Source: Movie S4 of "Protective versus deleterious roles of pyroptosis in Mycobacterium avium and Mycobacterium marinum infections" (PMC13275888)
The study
The authors infect living, anaesthetised zebrafish larvae with Mycobacterium avium, a nontuberculous mycobacterium lacking the ESX-1 secretion system, and examine how macrophages and neutrophils respond, comparing it in places with M. marinum.

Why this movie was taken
It is one of the cell-tracking recordings. Tg(mpeg1:mCherry-F);TgBAC(mpx:EGFP) larvae (macrophages mCherry, neutrophils EGFP) received about 50 CFU of E2Crimson-labelled M. avium in the tail fin at 3 days post-fertilization. By the caption the tracked cells, apparently those shown in cyan, are neutrophils; the display colours are not explained. Coloured dots and numbers are manual tracking marks (Fiji). Blue pixels in the last frame could be a track or another signal; this is unsure. Single panel. Confocal, 20x objective, one frame per minute for 9.5 h, stated as 1 to 10.5 h post-infection; no clock or scale bar is visible in the supplied frames.

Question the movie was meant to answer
How do individual neutrophils move in the infected tail fin over time, and does movement differ between cells with and without bacteria?

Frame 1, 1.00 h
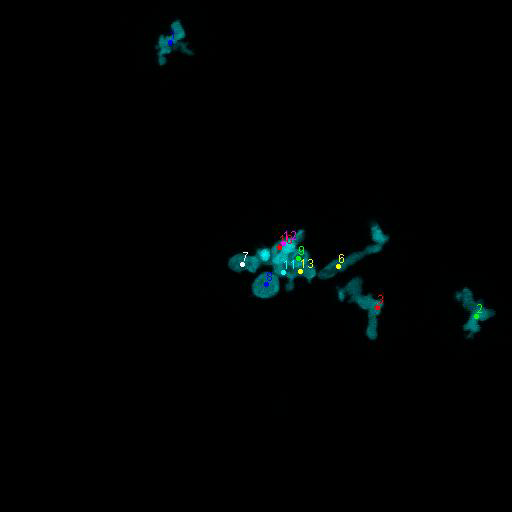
Neutrophils have already gathered in the larval tail fin an hour after *M. avium* was injected, presumably where the bacteria and the needle wound lie. The fin is a thin epidermal fold around loose matrix, through which leukocytes crawl. In other zebrafish work, wound signals such as hydrogen peroxide, chemokines such as Cxcl8 and lipid mediators draw neutrophils in. They advance by actin polymerization at the front and myosin contraction at the rear, and early arrivals can recruit others. Macrophages usually take up most mycobacteria, while neutrophil uptake varies with site and species. M. avium lacks ESX-1, the system M. marinum uses to damage host membranes, so tracking asks how neutrophils behave without that damage and whether carrying bacteria changes their movement.

The mpx reporter shows at least five tracked cells (9 to 13) packed so tightly that their borders merge, with 7 and 8 at the edge. Cell 6 is drawn out beside them and 1, 2 and 3 are branched, shapes typical of crawling neutrophils, though one frame gives no direction. Cell 8 is round and smooth, so probably not crawling. Bacteria and macrophages are not displayed here, but the companion recording of the same fin (Movie S1) shows bacterial rods against 8's edge, far-red speckle over the round cluster cells and a macrophage lying over 10 and 12. The round cells may therefore be loaded with bacteria, although signal over a cell does not prove uptake.

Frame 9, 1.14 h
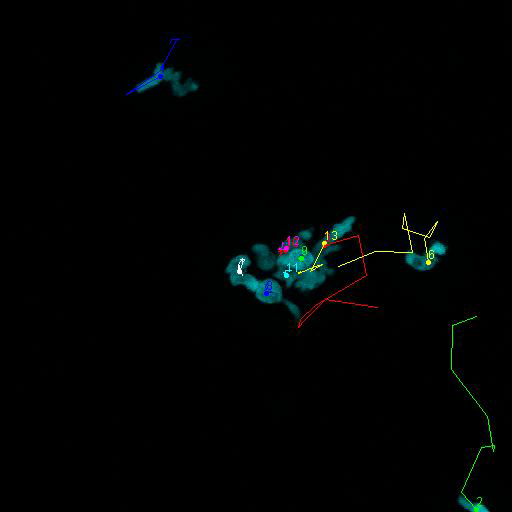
Neutrophils are splitting into two behaviours within about eight minutes: the core of the cluster holds its place while the cells around it travel fast. Cell 6 was leaving: its end away from the cluster led, then it turned and doubled back on itself. Cell 3 crawled to the cluster's edge, reversed, looped round and reached the cluster beside 13. Cell 2 left almost steadily to the edge of the field, and cell 1 advanced and then partly retraced its path. Such sharp turns fit rival actin-rich protrusions competing to become the front, with no single attractant gradient commanding every cell.

Cells 9 to 12 barely shift, perhaps held by adhesion, local attractants or bacteria they are engulfing. Cell 10 may also be held from outside, because the companion recording of the same minutes shows a macrophage spreading over it. Being parked is not being inert: 13 moves to the cluster's margin and 7 changes shape. Round cell 8 also stays put, supporting a non-crawling state, although processes now appear on both sides of it, possibly from a neighbour sliding past.

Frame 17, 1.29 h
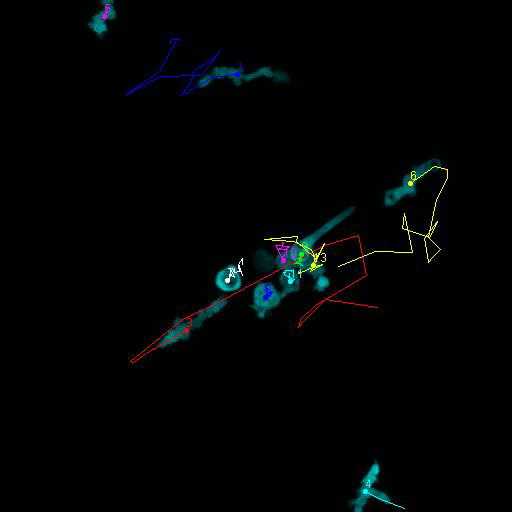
The neutrophil cluster loosens as mobile cells pass through or leave it. Cell 3 does not settle there: it threads through the cluster, emerges between 7 and 8, runs outward, then reverses along nearly the same line. Cell 6 also heads away before hooking back, and 13 patrols the margin and returns. These returns suggest that cues near the cluster still pull on the cells, though they could also be retracing paths through the matrix. Cell 2 has left the field while 4 and 5 enter, so traffic runs both ways.

Cell 7 has rounded up and separated, its EGFP forming a rim around a dim centre, perhaps a vacuole or the nucleus. Cell 8 stays round but sends out small protrusions, so it is not inert; its earlier processes disappeared, supporting a passing neighbour. Cell 10's round body dims and its track stops. In the companion recording of the same minutes (Movie S1) a macrophage has wrapped it by about 1.2 h, so engulfment explains the EGFP loss better than a focus shift. A long straight process grows out beside 9, probably a neutrophil stretching to leave.

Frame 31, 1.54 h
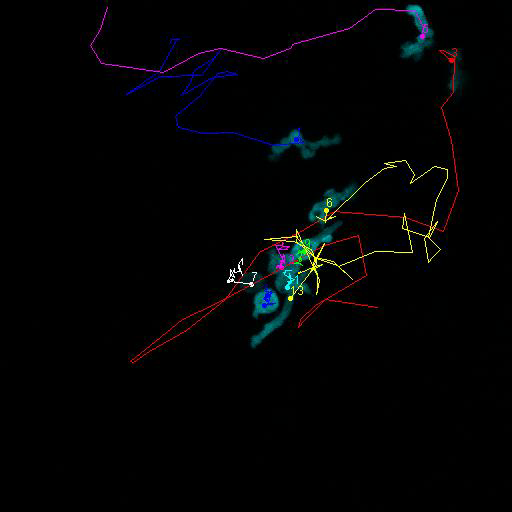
A macrophage is taking up neutrophil 7. After staying round, 7 keeps its EGFP until about 1.4 h, loses about half of it within three minutes and becomes a faint ghost that shifts toward the cluster, while 8 stays bright, so general bleaching is unlikely. Macrophages are not displayed here, but in the companion recording of the same fin (Movie S1, described as macrophages engulfing infected neutrophils) a macrophage touches 7 at about 1.34 h and closes round it as a ring by about 1.40 h, just before the EGFP falls; the wrapped cell is then drawn to the cluster. Quenching and digestion in an acidifying phagosome would fit, though whether 7 was already dying is not shown. Cell 10 dimmed earlier inside a macrophage. Cell 8 is still round yet keeps reshaping its protrusions.

In other zebrafish work, swarms form around a rounded, non-motile pioneer neutrophil that later releases its contents [PMC8298094]. Cell 6 does hurry back and then lingers at the cluster's edge, and 1 turns inward, but 3 passes through and travels far away while 5 crosses the fin without diverting. Any attractant is therefore local, or not sensed equally by every cell; engulfing 7 whole might also limit what it releases. Cell 13 makes repeated short outward runs and returns, drawing a star-shaped track.

A correction: the process beside 9 shortened within minutes and later re-extended, so it looks like probing rather than departure.

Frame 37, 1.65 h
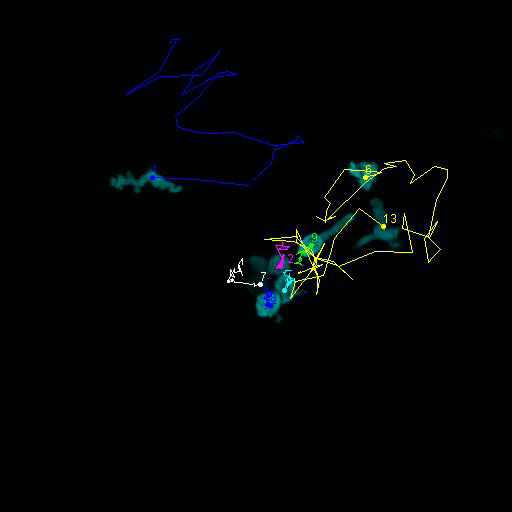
Mobile neutrophils are dispersing while a stationary core of 8, 9, 11 and 12 stays, which argues against a building swarm. Cell 13 ends its short patrols: it contracts beside 11, slides along the cluster past 9, then breaks away within a few minutes and ends up branched in the open matrix. Cell 6 briefly rounds, then stretches outward and gathers itself, as expected when a new front takes over and the rear is pulled in. Cell 1 turns away and speeds off, and 5 reverses out of the field. Any pull from the core is therefore weak, short-range, or one these cells have stopped answering, perhaps through receptor desensitization.

Cell 9 keeps its body anchored while its long process repeatedly shortens and regrows, so its actin machinery is active and it is probably held by adhesion. A dim round body now shows beside 12, close to where 7 faded. In the companion recording two round bodies at this spot, 7 and 10, are filled with macrophage signal and keep a trace of EGFP, so it is probably an engulfed neutrophil losing its reporter rather than a free cell coming back into focus.

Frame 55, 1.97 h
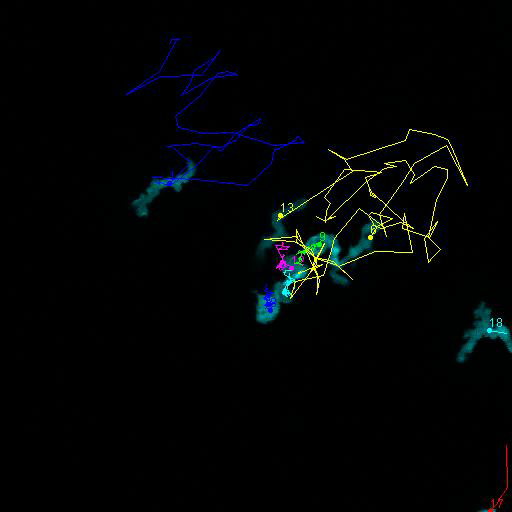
The dispersal was temporary, so I would correct the last note: the core of the cluster still draws or recaptures nearby neutrophils. Cell 13 runs far out, turns sharply and comes almost straight back to the margin near 12. Cell 6 wanders outward, then stretches until it meets 9. A short-range attractant could cause this, as could repeated random searching around a sticky site. Cell 1 loops without approaching, while 16, 17 and 18 appear at the far edge, showing traffic elsewhere in the fin.

The anchored cells are not passive. Cell 8, long rounded, extends and withdraws a process within minutes, and a much longer one grows from beside 11 and then retracts. Their cytoskeletons work, so adhesion or engulfment of bacteria probably holds them.

Cell 13 nearly vanishes on its outward run and reappears bright, so leaving the focal plane can mimic EGFP loss. That does not explain 7 and 10: the dim body beside 12 has disappeared, yet the companion recording still shows two macrophage-filled bodies in place, so the engulfed neutrophils remain while their EGFP goes.

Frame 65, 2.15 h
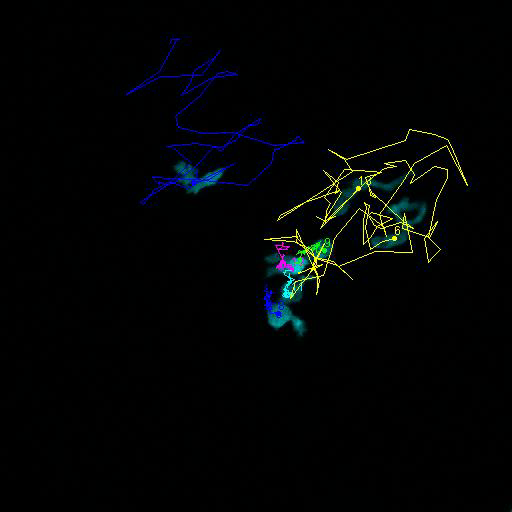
The core keeps a loose hold on its nearest neutrophils while a passing one ignores it. Cell 13 runs out, returns beside 9 by about 2.10 h, then leaves again, so its recapture is repeated but brief. Away from the core, 13 and 6 meet in the matrix, their EGFP merging into a loop, and part within minutes. Neutrophil contact alone therefore does not seem to hold them, which makes something local, such as bacteria, damaged tissue or a short-range attractant, a likelier anchor, though they may only overlap in depth.

Cell 18 makes a fast, nearly straight run out of the field, as a neutrophil with one stable front would. Cell 1 reverses twice and ends V-shaped, probably with two actin-rich fronts competing.

Cell 8 pushes out a thicker process and its body shifts slightly, perhaps beginning to polarize. The bright body at 9 dims abruptly at the end; a shape or focus change is as plausible as departure or EGFP loss.

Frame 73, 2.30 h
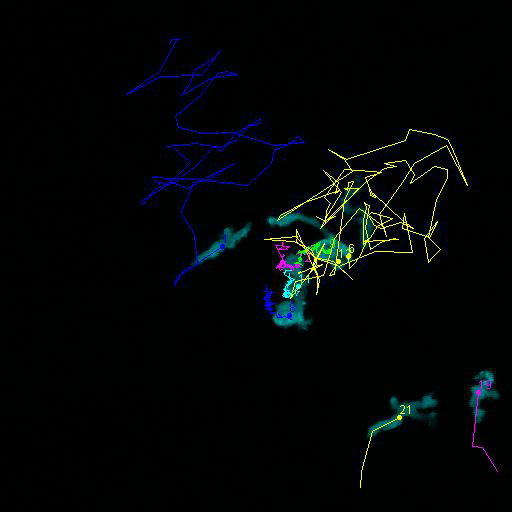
Neutrophils are converging on the core again: 13 and 6 come in from the matrix and both reach the side next to 9 by 2.28 h. Cell 13 covers most of its distance in the last few minutes. Two neighbours returning almost together fits a short-lived, local attractant pulse, though chance or one cell following the other could do the same. Cell 1 also drops down to the core's level, overshoots, then reverses and stretches toward it without touching. New neutrophils 19 and 21 crawl into the fin, but 21 veers away from the core, so any pull is not fin-wide.

Cell 8 puts out two long processes at 2.17 h, withdraws most of them by 2.22 h, then probes again while its body barely shifts. That is anchored sampling, so I would withdraw the suggestion that it was polarizing. EGFP persists at 9's position, which favours a shape or focus change for its dimming. A long curved process extends from there by 2.30 h, from 9 or from newly arrived 6.

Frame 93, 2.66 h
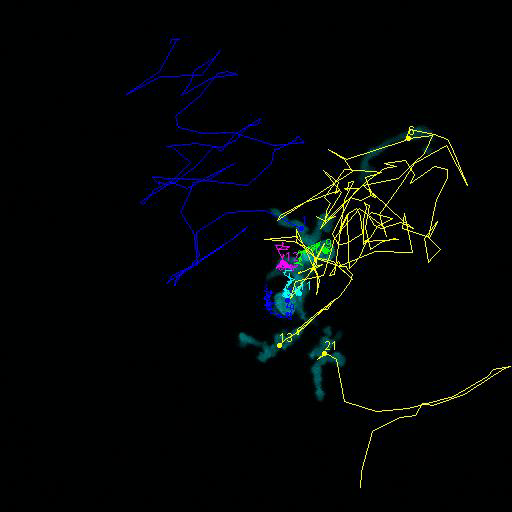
Neutrophil traffic around the core turns over: 13 and 6 leave 9's side, while 1 and 21 come in from different directions. Cell 21 first runs to the field's edge, then reverses, retraces part of its route and crosses to just outside the core beside 13 within about ten minutes. Its earlier veering away was therefore weak evidence against a wider pull. Cell 1 also moves away before turning back, and by 2.66 h it touches the core near 9. Intermittent attractant sensing could redirect both cells, but persistent random searching remains possible.

Cell 13 slides along the core past 8, doubles back, then reverses again. Cell 6 lingers near 9 until about 2.48 h, then moves far out, so arrival does not ensure capture. Cell 19 leaves the field.

Cell 8 remains anchored and round. A curved process that appears on the core's outer side by 2.42 h keeps reshaping, suggesting active probing, although its owner is unclear.

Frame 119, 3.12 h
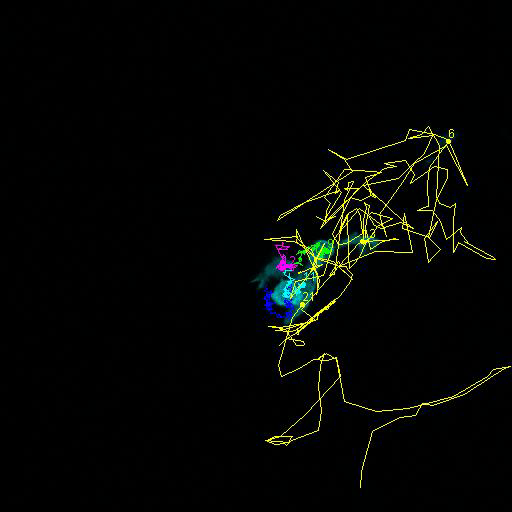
Contact with the core does not commit a neutrophil to stay. Cell 1, which had just touched 9's side, is already well away by 2.73 h, then crosses the outer matrix and leaves the field after 3.05 h, weakening the idea that an attractant had redirected it. On the way, 1 and 6 merge near 2.89 h but soon separate, again suggesting that neutrophil contact alone does not anchor them. Cell 6 remains outside, its EGFP almost invisible at the end, probably because it changed depth.

Cell 21 crawls away, pauses with several branches, then reverses. Its return is fastest after 3.05 h, carrying it into the core beside 8 and 11. Cell 13 patrols the margin below 8 until 3.05 h, then quickly passes to 9's outer side and stretches. Repeated returns fit a short-range cue that cells sense intermittently, or local searching along familiar paths.

Cells 8, 9, 11 and 12 stay anchored, while processes on the core's outer side keep reshaping.

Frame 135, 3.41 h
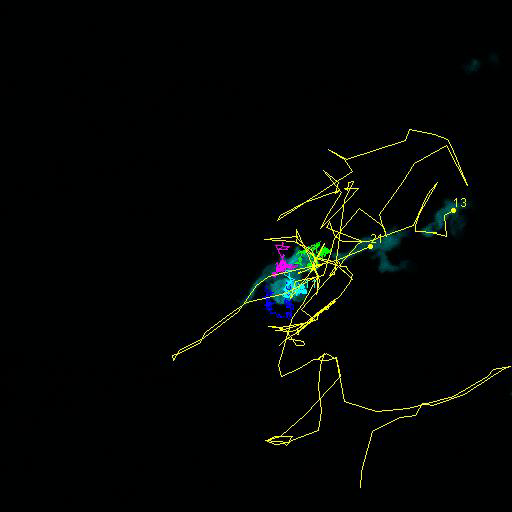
Neutrophil 21 shows that the core can be crossed without capturing a cell. It slips round the core soon after 3.12 h and stretches away on the opposite side. By 3.27 h its front has forked and its advance stalls. By 3.32 h its body is moving back while a thin end still trails outward, as expected when actin-driven protrusion switches ends and myosin pulls in the former front. It retraces almost the same line, perhaps along an easy path through the matrix or back toward a cue. It then crosses the core within minutes and exits past 9, so any cue does not simply stop cells at its source.

Cell 6 brightens again as it crawls down and out of the field, supporting a depth change rather than EGFP loss. Cell 13 leaves 9's side, loops back partway, then heads out again.

The core stays anchored, while branched processes on its outer side extend and withdraw, consistent with active probing; some may belong to untracked neutrophils.

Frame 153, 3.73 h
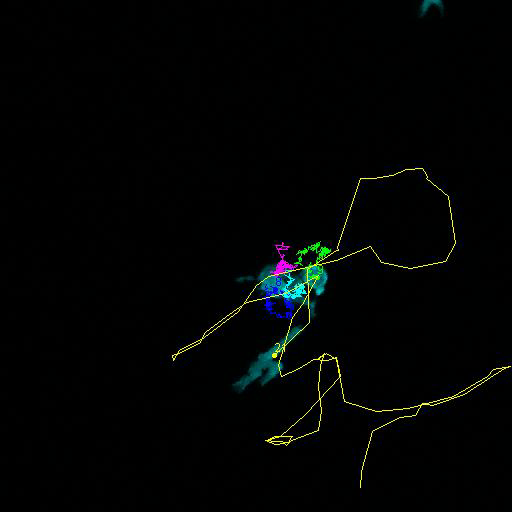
Neutrophils 13 and 21 now travel as a pair, unlike earlier meetings that soon ended. Cell 21 crawls out to 13 by 3.46 h. From about 3.52 h they share one merged EGFP shape, arc through the matrix, turn together at 3.63 h with a long front stretched toward the core, and reach 9's side by 3.68 h. One cell may follow the other, perhaps through a secreted attractant such as LTB4, or both may follow the same cue or easy path; their borders are too blurred to tell which leads.

Cell 21 then speeds past the core and emerges beyond it, branched, by 3.73 h, so the core again fails to hold it. Cell 13's track ends there: it may have joined the brighter, rounded body at 9, but it could simply have become indistinguishable.

Cell 22 enters far from the core, turns sharply and leaves, showing no sign of a fin-wide pull. Cells 8, 9, 11 and 12 stay anchored while processes beneath the core extend and reshape.

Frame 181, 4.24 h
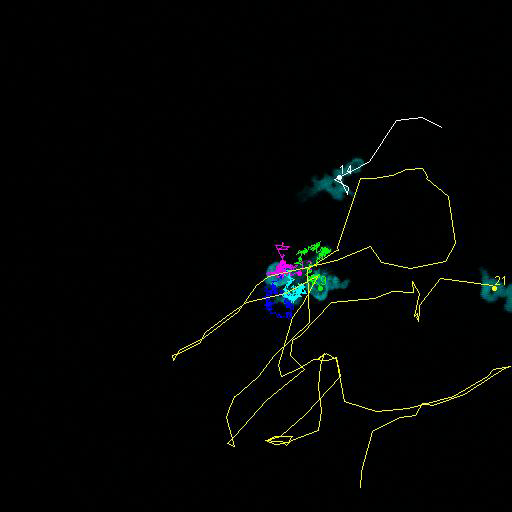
Neutrophil 21 keeps exploring without being captured. After heading outward from the core until just after 3.82 h, it switches polarity: by 3.90 h a forked front leads back toward the core while a thin rear trails, consistent with new actin-rich protrusions taking over and myosin retracting the old front. It sweeps past 9's side around 3.99 h with a process already extended beyond, so the core may help orient its return but does not stop it. In the outer matrix it stalls and stretches two long arms in different directions, probably competing fronts, before reaching the field's edge by 4.24 h. It travels alone, so its pairing with 13 was temporary.

Neutrophil 14, barely detectable at 4.08 h, emerges probably from another depth. It stretches toward the core by 4.15 h, then shortens, branches and stalls well short of it.

The core remains occupied, but the body at 9 now extends a broad process outward. That could be probing or early departure, and whether 13 is still within it remains unclear.

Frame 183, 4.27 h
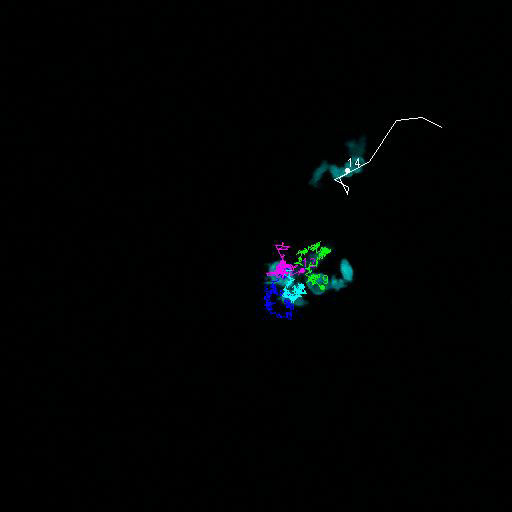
A neutrophil beside 9 reorganizes its whole shape within about two minutes while 9 itself stays anchored. The broad process seen at 4.24 h becomes a long, bright arc curving round the outer side of the core by 4.26 h. A minute later the arc's far end has been drawn in, leaving a compact oval body joined to 9's side by a thin neck. Rapid actin-driven extension followed by myosin contraction would explain this. Cell 9's round, dim-centred body persists throughout, so the moving part is probably a second neutrophil, perhaps 13 re-emerging from the merged EGFP. A bulbous process of 9 itself is still possible, and the neck means departure is not complete.

Cell 14 remains stalled short of the core: it replaces its long arm toward the core with differently placed branches each minute and its body slips back slightly, as competing fronts would cause. Cell 21 leaves the field, again uncaptured.

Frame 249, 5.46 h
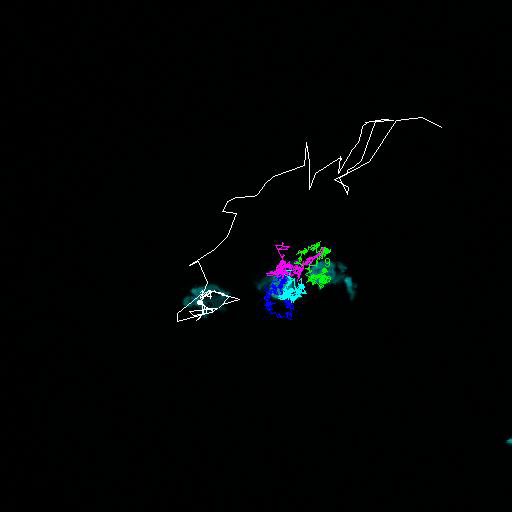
Neutrophil 14 breaks its stall and skirts the core, then settles into searching on the far side of it without visibly touching. By 4.47 h it is pulled into two bulbs joined by a thin tether, one near the core. This fits two rival actin-rich fronts pulling apart before myosin contraction reels one in, so its early back-and-forth track may partly reflect the mark switching ends. By 4.67 h it has curled round, and by 4.87 h it is branched beside the core. It then slows sharply, reaching toward the core at 5.07 h but only turning in a small loop through 5.46 h. A nearby cue or adhesive site could hold it there, though persistent local searching is possible.

The cell or process beside 9 never leaves: it slides and branches along 9's outer side, shrinks by 5.26 h, then extends outward again. Cell 12's track creeps toward 9, so I would correct "anchored": it shifts slowly within the core. Other neutrophil fragments appear at the field's edge without approaching.

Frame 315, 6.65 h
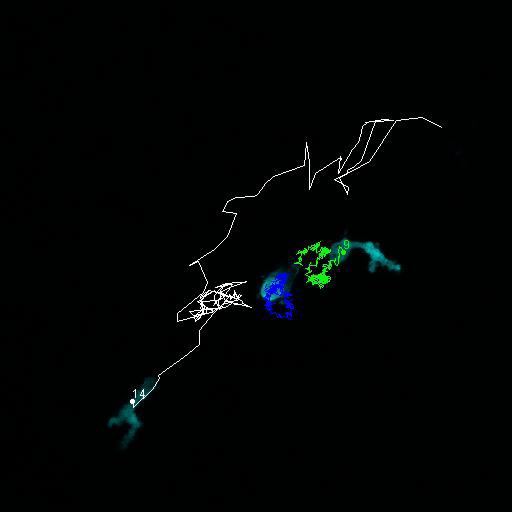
Neutrophil 14's long local search ends abruptly. It shuttles beside 8, reaching far enough at 5.86 h for their EGFP to meet, and drops back by 6.06 h. After another approach and withdrawal, it still lingers at 6.45 h. By 6.65 h it has run nearly straight away from the core, its branched end leading. A local cue fading, desensitized receptors or one front winning could release it; contact evidently did not capture it.

The core thins to two EGFP bodies, at 8 and 9, with a faint link. Tracks 11 and 12 stop by 5.66 h. Uptake by macrophages is a good candidate, because 7 and 10 lost their EGFP that way and the companion recordings show macrophages staying in the core, but departure, depth change and merging cannot be excluded. Cell 8 stays rounded and in place. At 9, a very long thin arm at 6.06 h shortens by 6.25 h, then arms extend in new directions. By 6.65 h, 9's body has shifted outward with the arm's base by about one and a half cell widths since 5.8 h, so I would now favour 9 as the arm's owner and revise "anchored": it is starting to leave, pulled by a dominant front. The companion recording of these minutes (Movie S2) is described as neutrophil reverse migration, and far-red signal overlies 9's body there, so it may be carrying bacteria.

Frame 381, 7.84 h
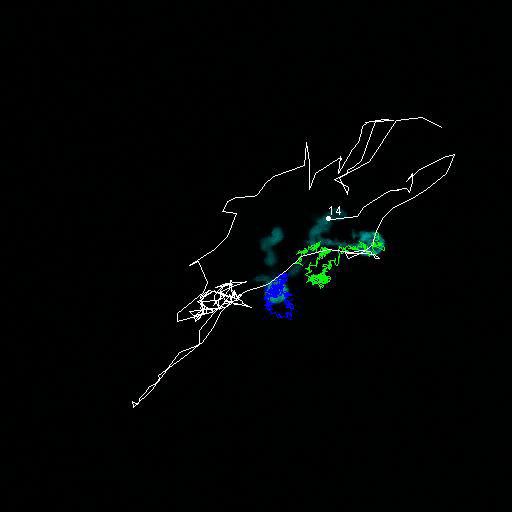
Neutrophil 14 had not been released from the core. By 6.85 h it has reversed and is retracing its outward path, and by 7.05 h it is back in its old search area, reaching toward 8. I would therefore withdraw fading cues or lasting receptor desensitization as likely reasons for its departure. It then passes 8 quickly, merges with 9's branched EGFP by 7.24 h and shuttles there briefly. After running outward, it turns sharply and stretches back toward the core by 7.84 h. Repeated return without capture fits an intermittent short-range cue, or reuse of easy paths through the matrix.

Cell 9 leaves the core by creeping rather than running. It replaces its long arm with differently directed processes while its dim-centred body moves outward until roughly 7.2 to 7.4 h, by which time it lies about five cell widths from 8 instead of two, and then it stalls. This is slow reverse migration, away from the site that gathered it. Weak traction against strong adhesion could explain the slow pace and the stall; so could a bacterial load, as the companion recording shows far-red signal over its body.

Cell 8 remains in place. A dim, bent body beside it at 7.84 h may be an untracked neutrophil arriving from another depth.

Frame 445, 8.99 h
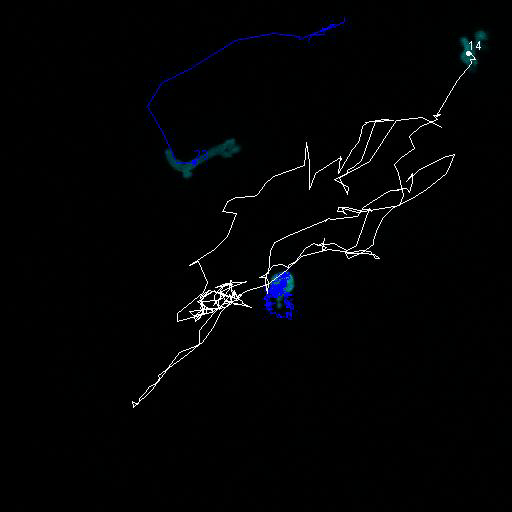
A macrophage reaches neutrophil 9 just as it breaks apart. By 8.04 h most of 9's EGFP lies in a long arm with a bright far end, joined by a thin tether to a dim base. Between about 8.1 and 8.2 h this becomes some ten separate EGFP pieces, which scatter, dwindle and are gone by 8.99 h. Macrophages are not displayed here, but in the companion recording of the same fin (Movie S3) one crawls in from the fin's far side, touches 9's body at about 8.1 h, overlaps several of the pieces and moves off after about 8.4 h. It may have torn and eaten a living cell held by a stuck rear, or cleared one already in apoptosis; the timing favours a part in the break-up but does not tell these apart. Cell 8 keeps its EGFP, so bleaching is unlikely. I would revise the last note: 9's stall was not stable anchorage.

Neutrophil 14 touches 8 around 8.04 h, hurries to 9's site and lingers around the fragments until about 8.61 h, then runs to the field's edge. Debris may have held or fed it, though timing alone cannot show this.

Only 8 remains of the core, still rounded. A newly tracked neutrophil enters, speeds up after 8.79 h and turns sharply, ending stretched well short of 8.

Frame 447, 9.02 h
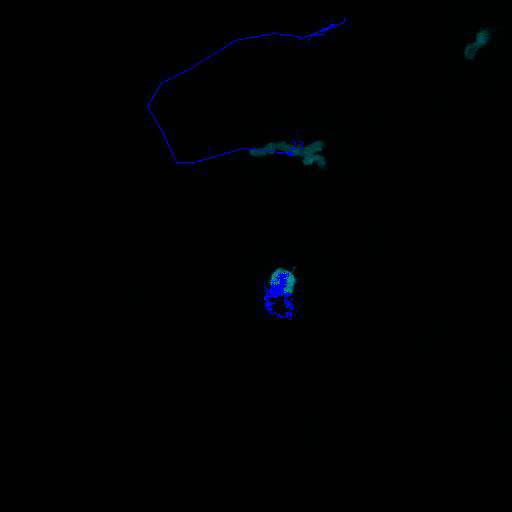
Neutrophil 23 is in a fast, persistent run, with one front dominant after its sharp turn. In two minutes both ends advance by about a body length: its bent rear straightens and follows the leading end, which has split into two lobes, so protrusion and rear retraction are well coupled. The forked front could be actin-rich lobes exploring rival paths around matrix obstacles, yet the cell has not stalled as 14 did with competing fronts. It passes 8 at a distance without turning toward it, so 8 exerts no visible pull over that range.

Cell 8 remains rounded and in place. A small bulb on one side is gone by 9.02 h, while a thin process appears on the opposite side, consistent with continued probing, though track marks hide part of the cell.

Neutrophil 14 pulls its branches into a compact, two-lobed shape at the field's edge. Its track ends, but its EGFP persists, so this is not evidence of death.

